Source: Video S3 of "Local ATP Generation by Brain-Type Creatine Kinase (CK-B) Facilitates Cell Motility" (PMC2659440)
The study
The authors ask whether brain-type creatine kinase (CK-B), an enzyme that makes ATP from phosphocreatine, and its position in the cell matter for cell movement and shape. They use mouse astrocytes and immortalized mouse embryonic fibroblasts (MEFs) lacking both CK-B and adenylate kinase 1 (AK1), into which single proteins are put back.

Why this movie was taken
To test the creatine kinase inhibitor cyclocreatine (5 mM), present in all four panels; no untreated cells are shown. Panels: top left, YFP (control); top right, CK-B (cytosolic); bottom left, MYR-CK-B (CK-B with a myristoylation tag that directs part of it to membranes); bottom right, AK1 (a different ATP-generating enzyme). Barrier assay: cells grow to confluence around a barrier, which is removed to leave a cell-free area. Coating fibronectin (1 µg/ml), stimulus bFGF (100 ng/ml), as labelled. Phase contrast, 10× objective, no fluorescent marker; one image every 10 min over 24 h, played at 10 frames/s. The movie opens with title cards; a clock is printed at top right. No scale bar visible in the frames seen.

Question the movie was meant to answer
How do the four cell lines move and what shapes do they take in cyclocreatine, and do they differ?

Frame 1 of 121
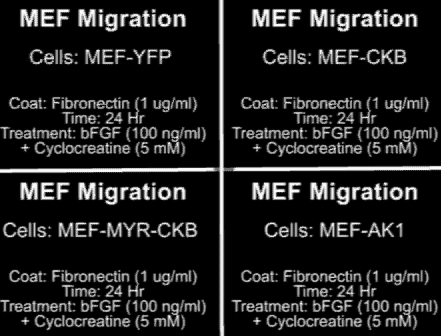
The system is a sheet of mouse fibroblasts about to invade open, fibronectin-coated ground. In fibroblasts generally, integrins grip fibronectin while bFGF receptors signal through Ras and PI3K toward Rac; actin polymerizes at the leading edge to push out a lamellipodium, and myosin II pulls the rear along. Actin turnover and myosin both consume ATP, which diffuses from mitochondria and glycolysis. Creatine kinase can regenerate it on the spot from phosphocreatine, whereas AK1 makes ATP and AMP from two ADP.

These MEFs lack both CK-B and AK1, so each panel tests one restored protein: YFP as control, CK-B in the cytosol, MYR-CK-B partly at membranes, where protrusion happens, or AK1. Cyclocreatine, a creatine analogue that CK phosphorylates into a poor phosphate donor, should blunt any benefit that depends on CK catalysis. If it works, the CK-B lines should resemble YFP cells; AK1 does not use creatine and should be spared direct inhibition. Without untreated cells, similarity here could not by itself prove inhibition.

No cells are visible yet: the title cards only confirm the four lines and that all share fibronectin, bFGF and 5 mM cyclocreatine, so their starting shape and edge position remain unknown.

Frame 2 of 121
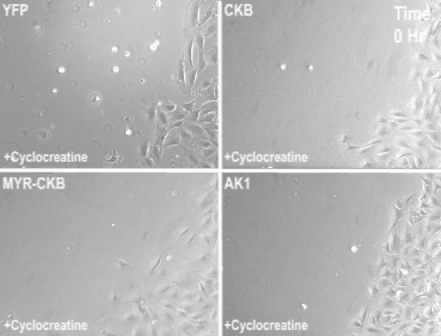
The four sheets have just lost their barrier, so their edges mostly reflect how the cells packed against it, not yet a response to open fibronectin. At 0 h the upper YFP edge cells lie as spindles along the border, while those lower down are broad and polygonal. The AK1 sheet is tightly packed with a fairly distinct front. CK-B and MYR-CK-B edges are looser: a long, thin CK-B cell reaches into the gap, and a few MYR-CK-B cells sit ahead of their sheet. These could be early polarized cells or cells displaced when the barrier came off; one time point cannot tell.

The bright, round bodies in the gap, most numerous with YFP, are probably detached or dying cells, which refract strongly because they are not spread.

Starting density and edge position differ between lines. Crowding itself can affect fibroblast migration, so each sheet's advance must be judged from its own starting edge. Softer focus also makes thin lamellipodia hard to judge in the two CK-B lines.

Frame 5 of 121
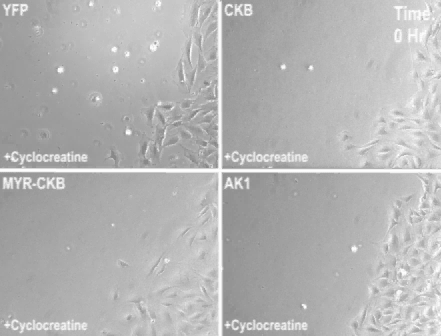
The fibroblasts are reshaping at their edges but have not yet advanced as sheets; the clock still reads 0 h. Near the YFP front, an isolated cell with a ragged outline has drawn into a compact, star-shaped body with short processes, so it is alive and attached. Several YFP edge cells also look narrower, and the uppermost AK1 edge cell has changed its outline. In MYR-CK-B, the spindle ahead of the sheet now looks like two parallel strands, either two neighbouring cells or one reshaped cell.

Such changes need only local actin turnover and myosin contraction, which probably precede sustained traction on fibronectin. Disturbance from barrier removal or new medium could do the same, and slightly altered focus may exaggerate the sharper outlines. The long CK-B cell still reaches into the gap with little net movement.

The bright, round bodies mostly hold position, so they are probably loosely stuck rather than drifting. No line-specific effect of cyclocreatine can be read yet.

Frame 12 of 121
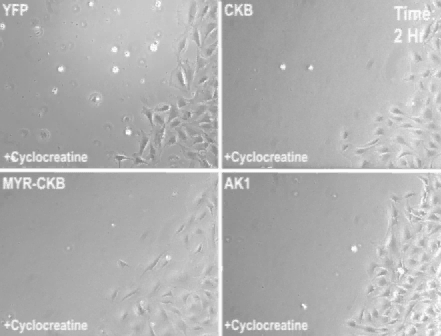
By the 2 h mark the fibroblasts are polarizing and crawling one at a time rather than advancing as sheets. Each edge cell is probably concentrating Rac-driven actin assembly at one end while myosin draws in the rest, with weak cell-cell adhesion letting neighbours separate. The isolated YFP cell trades its star shape for a long axis pointing at the sheet, where an edge cell now lies close to its tip, so open ground does not dictate the direction of every cell. A CK-B edge cell higher up pushes a process into the gap, and at the lower AK1 edge a cell stretches outward.

My "long CK-B cell" was probably two cells: a small cell at its tip is now separate, while the spindle itself has barely moved. The paired MYR-CK-B strands persist, favouring two neighbours.

All four lines still reshape in cyclocreatine, so basic motility survives it, but none has gained enough ground to rank them.

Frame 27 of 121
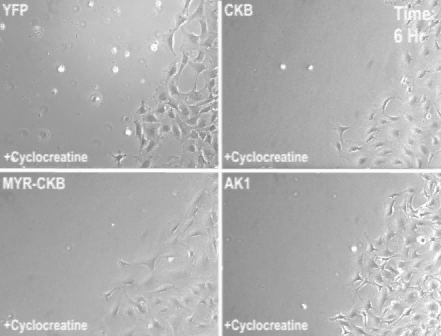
By the 6 h mark the fibroblasts are still loosening and probing more than invading, and some AK1 cells are also dividing. Near the AK1 front, one cell rounds up, becomes two joined bodies and flattens again within a few frames, as expected of mitosis; others round up too, one still round now. bFGF is a known fibroblast mitogen, so AK1 sheet expansion may partly reflect proliferation. These rounded cells lie within the sheet, unlike the static bodies in the gap.

The AK1 edge has become many-pronged and reaches modestly outward, most clearly at its lower end. YFP cells also edge forward while pulling apart behind the front, leaving arc-rimmed holes; myosin tension between adhesion sites probably curves those borders. Concave edges also appear in a crescent-shaped CK-B cell and between the leading MYR-CK-B cells, whose front has barely moved.

The isolated YFP cell is star-shaped again, so its earlier axis was transient. The lines still cannot be ranked.

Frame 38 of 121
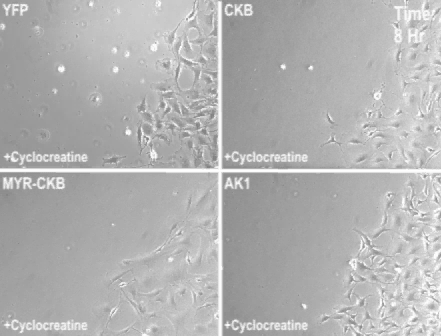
By the 8 h mark the fibroblasts are turning over their shape quickly while their fronts creep outward, CK-B and AK1 more than MYR-CK-B. The MYR-CK-B leaders draw out into a long, thin strand along the front, with slender spindles below, yet their outermost tips barely advance. Probably actin-driven extension and myosin tension pull cells thin between adhesions; sharper focus also makes these outlines clearer.

The two CK-B scouts recast themselves within a few frames, one now a crescent and the other three-pronged, and edge slightly outward. A YFP cell lets go of the upper front and spreads flat in the gap, while the isolated YFP cell lower down stretches out again after compacting.

Rounding is not peculiar to AK1: a lower YFP edge cell rounds up, two CK-B neighbours at the upper edge round together and re-spread within about an hour, and a CK-B cell that was angular shortly before also rounds, keeping thin processes, probably retraction fibres. Mitosis is possible, but no daughters can be identified. In AK1, a bright cell rounds and flattens again within the sheet, while its front remains many-pronged.

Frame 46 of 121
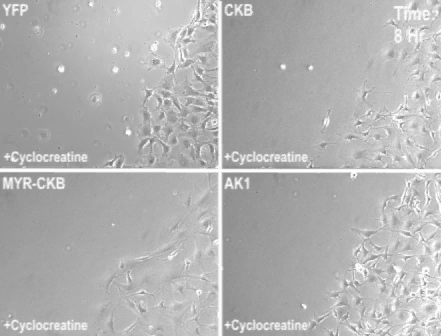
The fibroblasts keep exchanging contacts and shape within their sheets, and little of that activity becomes invasion while the clock still reads 8 h. YFP cells show it best: the large holes near the top of their front are lost as neighbours regroup into narrow spindles, while new arc-rimmed gaps open lower down. The holes are therefore short-lived, probably made and lost as adhesions fail under myosin tension and neighbours spread again.

The rounded YFP and CK-B cells have flattened or been replaced by spread cells, which fits mitosis better than death, though I cannot pair daughters. A MYR-CK-B cell just behind the front also rounds briefly, then elongates.

The upper CK-B scout lengthens, then contracts into a compact body; the lower one shifts slightly outward, keeping a process toward the sheet. AK1 cells advance modestly at the lower front, but their upper prong holds still, as does the MYR-CK-B front. Cyclocreatine's effect remains unresolved.

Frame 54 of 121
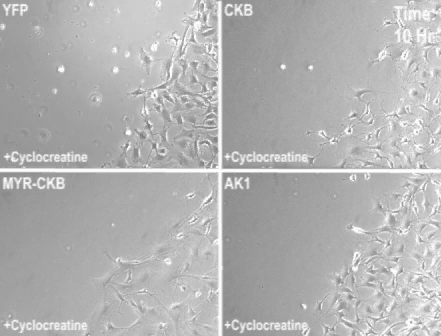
The fibroblasts are now crawling outward slightly, still mostly as single cells or short chains. The two CK-B scouts show how scouts link up: the upper one stretches toward the lower, they lie side by side, then their rear ends meet. Both become compact with thin processes, in a loose chain back toward the sheet. Their bodies probably contract while adhesions hold the tips, though sharper focus at the end adds brightness.

A YFP edge cell pushes out at the end of a long strand of aligned cells, and the flat YFP cell that earlier left the upper front, now the isolated YFP cell farthest from its neighbours there, lengthens and shifts outward. MYR-CK-B leaders extend thin processes past their earlier tips. The AK1 prong leader narrows and thickens but gains little ground.

Behind that leader, an AK1 cell rounds up and then gives way to smaller bodies, suggesting mitosis. At the upper boundary, one bright AK1 body resolves into two that separate, either daughters or a pair coming into view. The modest gains still do not separate the lines.

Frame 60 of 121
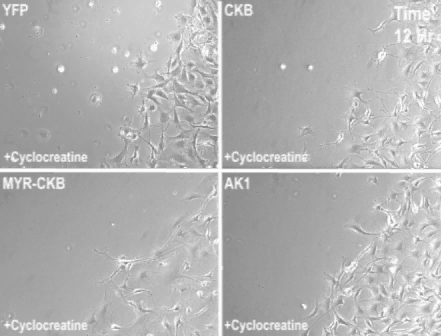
The fibroblasts make and break contacts within about two hours, so the links between leading cells do not mature into collective advance. The linked CK-B scouts show this: the outer one rounds up, loses its neighbour and settles as a small, ragged star, while the other's body shifts back toward the sheet, leaving a long, thin process. Contraction probably outlasts weak cell-cell and fibronectin adhesions. The YFP strand also breaks up, leaving its former leader free as a star; the isolated YFP cell compacts again.

The AK1 prong leader flattens into a curved spindle with its tip nearly in place. The broad cell at its base narrows, rounds up and elongates again, either attempting mitosis or contracting; no daughters are clear. Below, front cells stretch along the edge rather than into the gap. One body of the pair at the upper boundary has spread, which supports living daughters over debris. A MYR-CK-B leader extends a forked process outward, but its body gains little. Cyclocreatine clearly spares rapid reshaping; the lines still cannot be ranked.

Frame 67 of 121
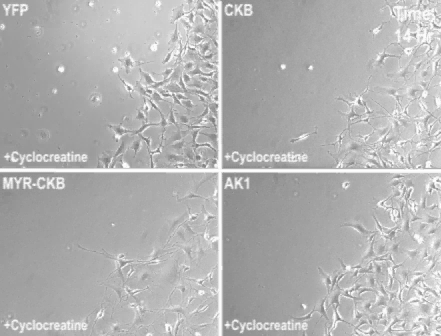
Some leading fibroblasts now convert more of their shape change into displacement, though still mostly as individuals. The isolated YFP cell shifts outward as a star trailing a thin process toward the sheet, probably an adhesion it has not yet released. The freed strand leader stretches into a spindle and moves outward too. Lower down, a compact, bright YFP cluster flattens into a spread leader joined to the sheet by a branched chain of cells around open spaces, so contacts still form even as others fail.

The outer CK-B scout goes from star to three-pronged to narrow spindle with its body nearly in place, so only its outer tip reaches farther. The MYR-CK-B leader likewise lengthens its thin process markedly while its body stays put: in both, protrusion is not matched by body translocation. AK1 front cells that lay along the edge now point into the gap, and the prong leader gains a little ground. The clearest body movement is in YFP cells, which lack CK-B, so this gain is not CK-specific.

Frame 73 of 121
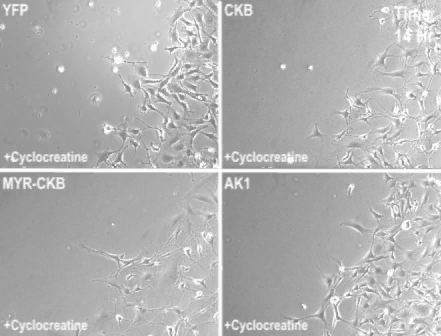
The leading fibroblasts now give up spread shape, and some of their ground, faster than they rebuild it. The outer CK-B scout collapses abruptly from spindle to compact ball near its sheet-facing end, then takes several frames to spread into a three-pronged star, so its body ends nearer the sheet. Its front adhesions probably failed under myosin tension; re-spreading then needs new actin assembly and grip.

The isolated YFP cell also rounds up, leaving straight, thin processes anchored on both sides, and the lower YFP leader rounds while its chain's ring of cells breaks open. An AK1 cell just behind the lower front rounds, and so does a cell at the lower MYR-CK-B front. Mitosis, contraction or early death could each explain these; no daughters are visible.

The MYR-CK-B leader's process thickens while its tip hardly moves, so cell body is probably beginning to flow forward, modifying my view that protrusion outran translocation. The lower AK1 leader extends outward slightly. Rounding in all four lines argues against a line-specific effect.

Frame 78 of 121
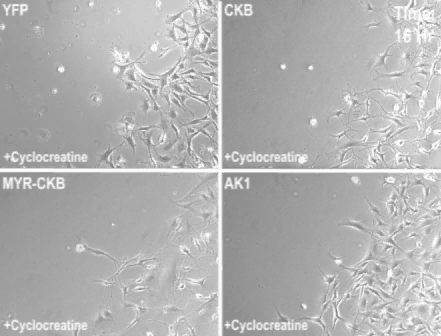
By the 16 h mark the leading fibroblasts are losing their footing by rounding, and what follows differs from cell to cell. Both rounded YFP leaders fail to re-spread and end as ragged, lobed bodies. The lower one briefly shows two bodies side by side, so division is possible there; blebbing, sustained contraction and early death also remain open. Sheet neighbours nevertheless stretch toward the upper one as a curved chain, probably held under tension between end adhesions.

The CK-B scout contracts abruptly into a bright ball at the end of one of its prongs, so its regained grip did not last. At the tip of the MYR-CK-B leader's process, a round body appears abruptly while the strand behind stays spread. My "process" may therefore have held a second cell, weakening the idea of body flow.

In AK1, a round cell within the sheet becomes two joined bodies, then flattens, consistent with division. The lower AK1 leader's outer prong now stands apart as a separate cell. Outcomes vary too much to assign them to cyclocreatine.

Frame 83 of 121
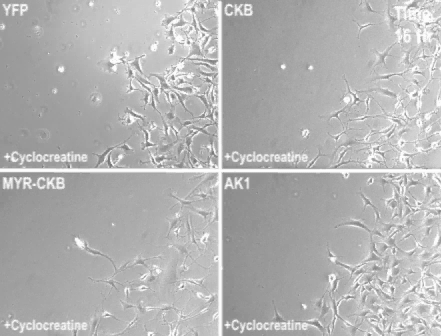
The fibroblasts let tension-bearing links fail and rebuild their shape around the adhesions that remain. In YFP, the curved chain reaching the upper ragged cluster breaks near its outer end; its cells draw back into shorter, thicker bodies, as expected if myosin had been pulling between end adhesions. The lobed cluster stays put without spreading, so division, contraction and death all remain open. Beside the lower cluster an elongated cell appears, either a neighbour or partial re-spreading.

The MYR-CK-B tip body elongates into a bright teardrop in line with its strand, so its rounding was reversible, though one cell or two remains unclear. The CK-B scout stays a compact ball and shifts by about its own diameter, outward and along the front, without visible long processes; its grip on fibronectin is probably weak. In AK1, the prong leader lengthens into a smooth arc and gains slight ground, while a front cell below rounds up.

Much of this change arrives in one step in all panels after near-stillness, possibly uneven sampling, so speeds are unreliable. The lines remain unranked.

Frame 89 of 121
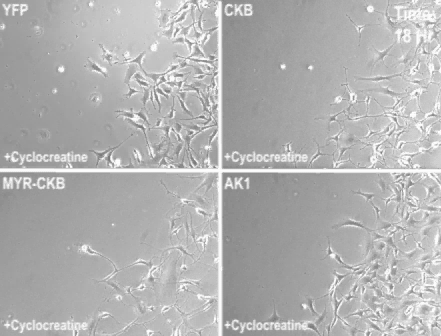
The fibroblasts are recovering from rounding, and one YFP leader probably comes out of it as a daughter pair. In YFP, the upper ragged cluster first re-spreads, linked to the sheet by a short process, then resolves into two spiky cells. They separate, and one moves farther into the gap, so the cluster was alive: mitosis fits best, though two contracted neighbours parting would look similar. The lower cluster flattens into elongated cells alongside its neighbour, so it too was alive.

The CK-B scout keeps drifting outward and along the front while round, more than its own diameter again, then lengthens into one short, narrow body with bright edges. It probably held the surface only weakly and is now regaining grip. The MYR-CK-B tip cell loses its bright teardrop shape and draws slightly back while its strand holds, as if rear tension outweighs grip at the front. In AK1, the rounded front cell flattens again, and the arc-shaped prong leader barely moves.

Re-spreading needs fresh adhesions and actin assembly, and YFP cells manage it in cyclocreatine without CK-B, so CK-B is not essential for it.

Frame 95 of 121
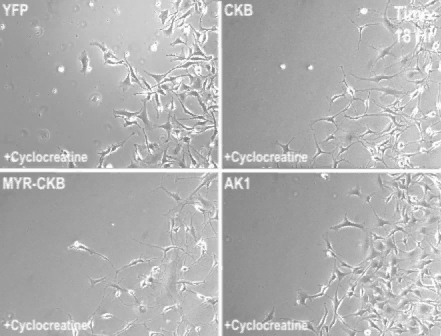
Leading fibroblasts are now turning renewed spreading into outward travel, partly by releasing links behind them. The outer YFP cell of the presumed daughter pair moves farther into the gap as it turns broadside to its path, as if a wide lamellipodium were pulling it; its partner instead lengthens and stays chained to the sheet.

The CK-B scout spreads into one multi-pronged star, well away from where it had rounded, so rounding was reversible and I see no second daughter. Another compact CK-B cell also re-spreads.

The MYR-CK-B tip cell advances slightly as a short spindle with a thinning tail, so its earlier backward slip was temporary and the "strand" was probably several cells. In AK1, the prong leader shortens at the rear and becomes three-pronged, and the cell above shifts outward as its link to a follower is lost. At the lower AK1 front, a chain stretches into the gap; its lead cell has reached one of the bright, loose bodies, which now moves with it after staying still since the start. That motion reports real traction by the cell.

Cyclocreatine still permits re-spreading in the YFP and CK-B lines alike, without showing whether CK was inhibited.

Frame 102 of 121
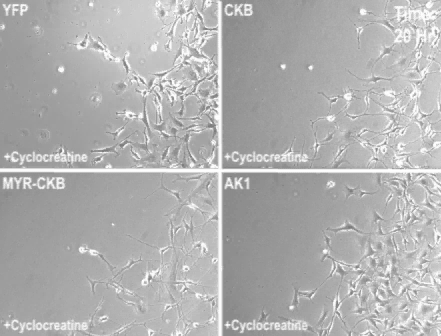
The fibroblasts are re-forming contacts at the front, so separation and reunion both continue and open ground alone does not hold a leader's direction. The outer YFP cell narrows, moves beside its chained partner and rejoins it, ending as a many-pronged cell at the chain's tip; contact probably redirected its protrusion. In AK1, a follower likewise catches up with the cell above the prong leader, while the leader itself stays three-pronged with little gain. The chain at the lower AK1 front does gain ground: its lead cell turns upright and carries the bright, loose body farther outward.

Rounding returns elsewhere: a CK-B star and the cell below it contract into bright bodies while keeping thin processes. Mitosis or contraction could explain these; no daughters are visible yet. The MYR-CK-B tip cell rounds and slips back, now clearly distinct from the spindle behind it, supporting a strand of several cells. A neighbouring MYR-CK-B cell lengthens its fine process slightly outward.

At 20 h, reversals occur in more than one line, so they cannot be attributed to CK inhibition.

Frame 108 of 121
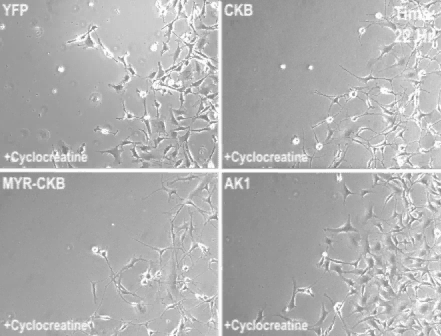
By the 22 h mark many leading fibroblasts are contracting and cutting links, so most gain little ground. In CK-B, the two cells that rounded earlier are still round, and others along the lower front and upper edge join them, several still anchored by straight, thin processes. Several YFP cells are round too, and a cluster of compact MYR-CK-B cells stays round behind its front. More than an hour of rounding without visible daughters fits slow mitosis or sustained contraction, and because it spans the lines I would not call it a CK-B effect.

The MYR-CK-B tip cell slips farther toward the sheet, probably because front adhesions yield before rear ones, while a cell below it separates as a lone spindle. In AK1, the prong leader loses its long rear link, opening the ring of cells behind it, yet it barely advances; a cell below rounds between long processes.

In YFP, the tip cell fans out and stays chained to its partner, while a pale, flat cell beside the chain gives way to a compact, spiky one. Lower down, a spindle rounds, now isolated from the sheet.

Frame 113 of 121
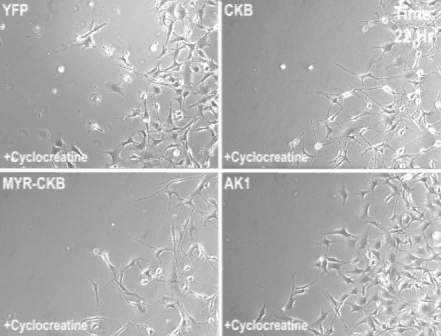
The fibroblasts at the front are recovering from the last wave of rounding, but they regain shape more than ground. In CK-B, two of the bright bodies anchored by thin processes flatten into elongated cells, and an outer one turns ragged and longer while its neighbour stays round. That makes sustained death unlikely and suits either slow mitosis or reversible contraction; I cannot pair daughters there. The rounded AK1 cell at the lower front also opens into slender spindles, so recovery is not CK-B-specific. Within the AK1 sheet, a round cell becomes two joined, bright bodies, as expected of a division, so proliferation still adds cells behind that front late in the day.

YFP cells show the opposite step: the partner in the outer chain contracts into a ragged ball, breaking its link to the tip cell, which narrows into two strands and draws back slightly. Myosin tension probably outlasted that contact. Deeper in the sheet, a pair of small joined bodies appears, possibly a division.

The MYR-CK-B tip cell holds position as its follower elongates, and the lone spindle lengthens along the front. Cyclocreatine still leaves re-spreading intact across lines.

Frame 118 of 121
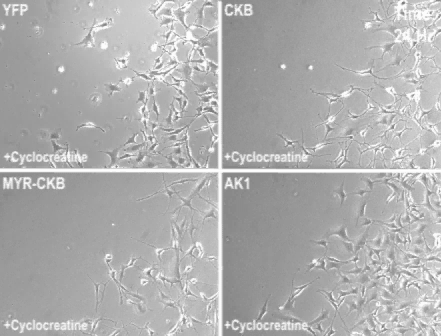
By the 24 h mark the fibroblasts have largely rebuilt their spread shapes, yet the fronts still gain little ground. The CK-B cell that stayed round finally flattens into an elongated cell, and its ragged outer neighbour becomes a many-pronged star reaching slightly outward. This makes reversible contraction or slow mitosis, rather than death, the better reading. The isolated lower YFP cell likewise opens from a ragged ball into a smooth, curved spindle, so new adhesions form without CK-B.

Contraction continues elsewhere. The outer YFP partner becomes a smooth, round body while the tip cell broadens, and another front cell briefly links to the sheet, then pulls free as a compact star. The MYR-CK-B tip cell slips back again, probably because its front grip yields to tension toward its follower, while the lone spindle turns forked. In AK1, the prong leader itself gives up its long, narrow shape and spreads broadly, with a pale fan facing the gap that is probably a lamellipodium.

Over the day, all four lines keep changing shape in cyclocreatine; without untreated cells, this cannot establish CK inhibition or a ranking.

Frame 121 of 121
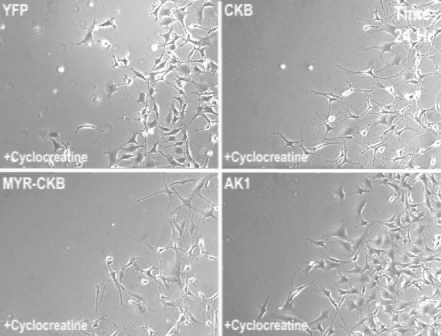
In the last frames the fibroblasts are still regaining grip, so after 24 h in cyclocreatine the system remains active rather than exhausted. In YFP, the round outer partner turns ragged and less refractile, probably beginning to re-spread, and the compact star just ahead of the front opens into several prongs. Two bright, touching bodies appear at the lower YFP front, either daughters or neighbours rounding together. A bright CK-B cell at the upper edge flattens and the lower outer star lengthens a process into the gap, while a small AK1 front cell reaches outward and another bends into a crescent. The MYR-CK-B tip cell stays compact and stationary.

Actin assembly and myosin contraction evidently keep running in every line, YFP included, so their ATP supply needs neither CK-B nor AK1. The lines move in broadly similar ways, as CK inhibition would predict, but different starting edges and the lack of untreated cells leave that untested here.

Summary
Fibroblasts crawl by building actin-rich protrusions, gripping fibronectin and pulling with myosin; all of this consumes ATP. Here the cells left their sheets mainly as individuals and short, unstable chains. After barrier removal they reshaped in place, and by 2 h single cells were polarizing. From about 6 to 8 h, arc-rimmed gaps opened and closed as neighbours parted and re-spread, while the fronts crept outward. By 14 h, leaders in all four lines lay farther out than at 8 h, but cells in every line then rounded up, and some lost ground. Between about 16 and 18 h, rounded leaders spread again: a YFP leader probably as a daughter pair, the CK-B scout as a single cell after drifting while round. Another wave of rounding near 22 h, plain in CK-B and YFP, had largely reversed by 24 h.

Repeated retraction, probably myosin-driven, cancelled much of the protrusion, so the fronts advanced modestly: about a fifth of the panel width in MYR-CK-B and roughly a quarter to a third in the other lines. Starting edges, density and some division, clearest in AK1, also shaped that advance. The machinery remained active throughout, even in YFP cells lacking both CK-B and AK1.

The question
The movie answers this partly. In cyclocreatine, all four lines move irregularly, as spindles, multi-pronged stars and temporarily rounded cells, with modest net advance (compare frames 38, 73, 95 and 121). I see no motility advantage for CK-B or MYR-CK-B over YFP; MYR-CK-B gains least, and its tip cell holds its outpost until about frame 95, then falls back by frame 121. CK-B and MYR-CK-B cells often show longer, finer processes, while AK1 cells stay more crowded, but density and focus differ too. No untreated cells are shown here. In the companion movie without cyclocreatine (Video S2), the same front measure advances roughly a third to a half of the panel in CK-B and over half in MYR-CK-B, whose cells move out as a dense, aligned sheet, whereas YFP advances about as far as here. That contrast fits cyclocreatine removing the benefit of CK-B, but it compares single fields from separate recordings.

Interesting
1. Rounded leaders often re-spread, while thin processes may stay anchored (frame 73, YFP). This could be mitosis, in which cells dismantle focal adhesions and leave retraction fibres [PMC9106588], or reversible contraction. I am confident of recovery, not of cause. A histone reporter, with and without a myosin inhibitor, would separate them.

2. Leaders gain ground and then lose it, as in the MYR-CK-B tip cell (frames 95 to 121), while the CK-B scout drifts several body widths when round (frames 78 to 89). Weak or front-first loss of adhesion may explain both. The movements are clear, the mechanism a guess. In contrast, an AK1 lead cell carries a loose body outward from about frame 90, so traction can be steady. Paxillin imaging with traction-force microscopy, across several fibronectin doses, could test it.

3. Contacts form and break within hours, and the outer YFP cell turns back to rejoin its partner around 20 h. In other embryonic fibroblasts, collision commonly stops forward movement (contact inhibition of locomotion, PMC4761371); contact here may redirect protrusion while weak junctions prevent collective advance. I am moderately sure of the brief contacts and unsure of the steering. Rac reporters, N-cadherin manipulation and tracking of many encounters could test this.

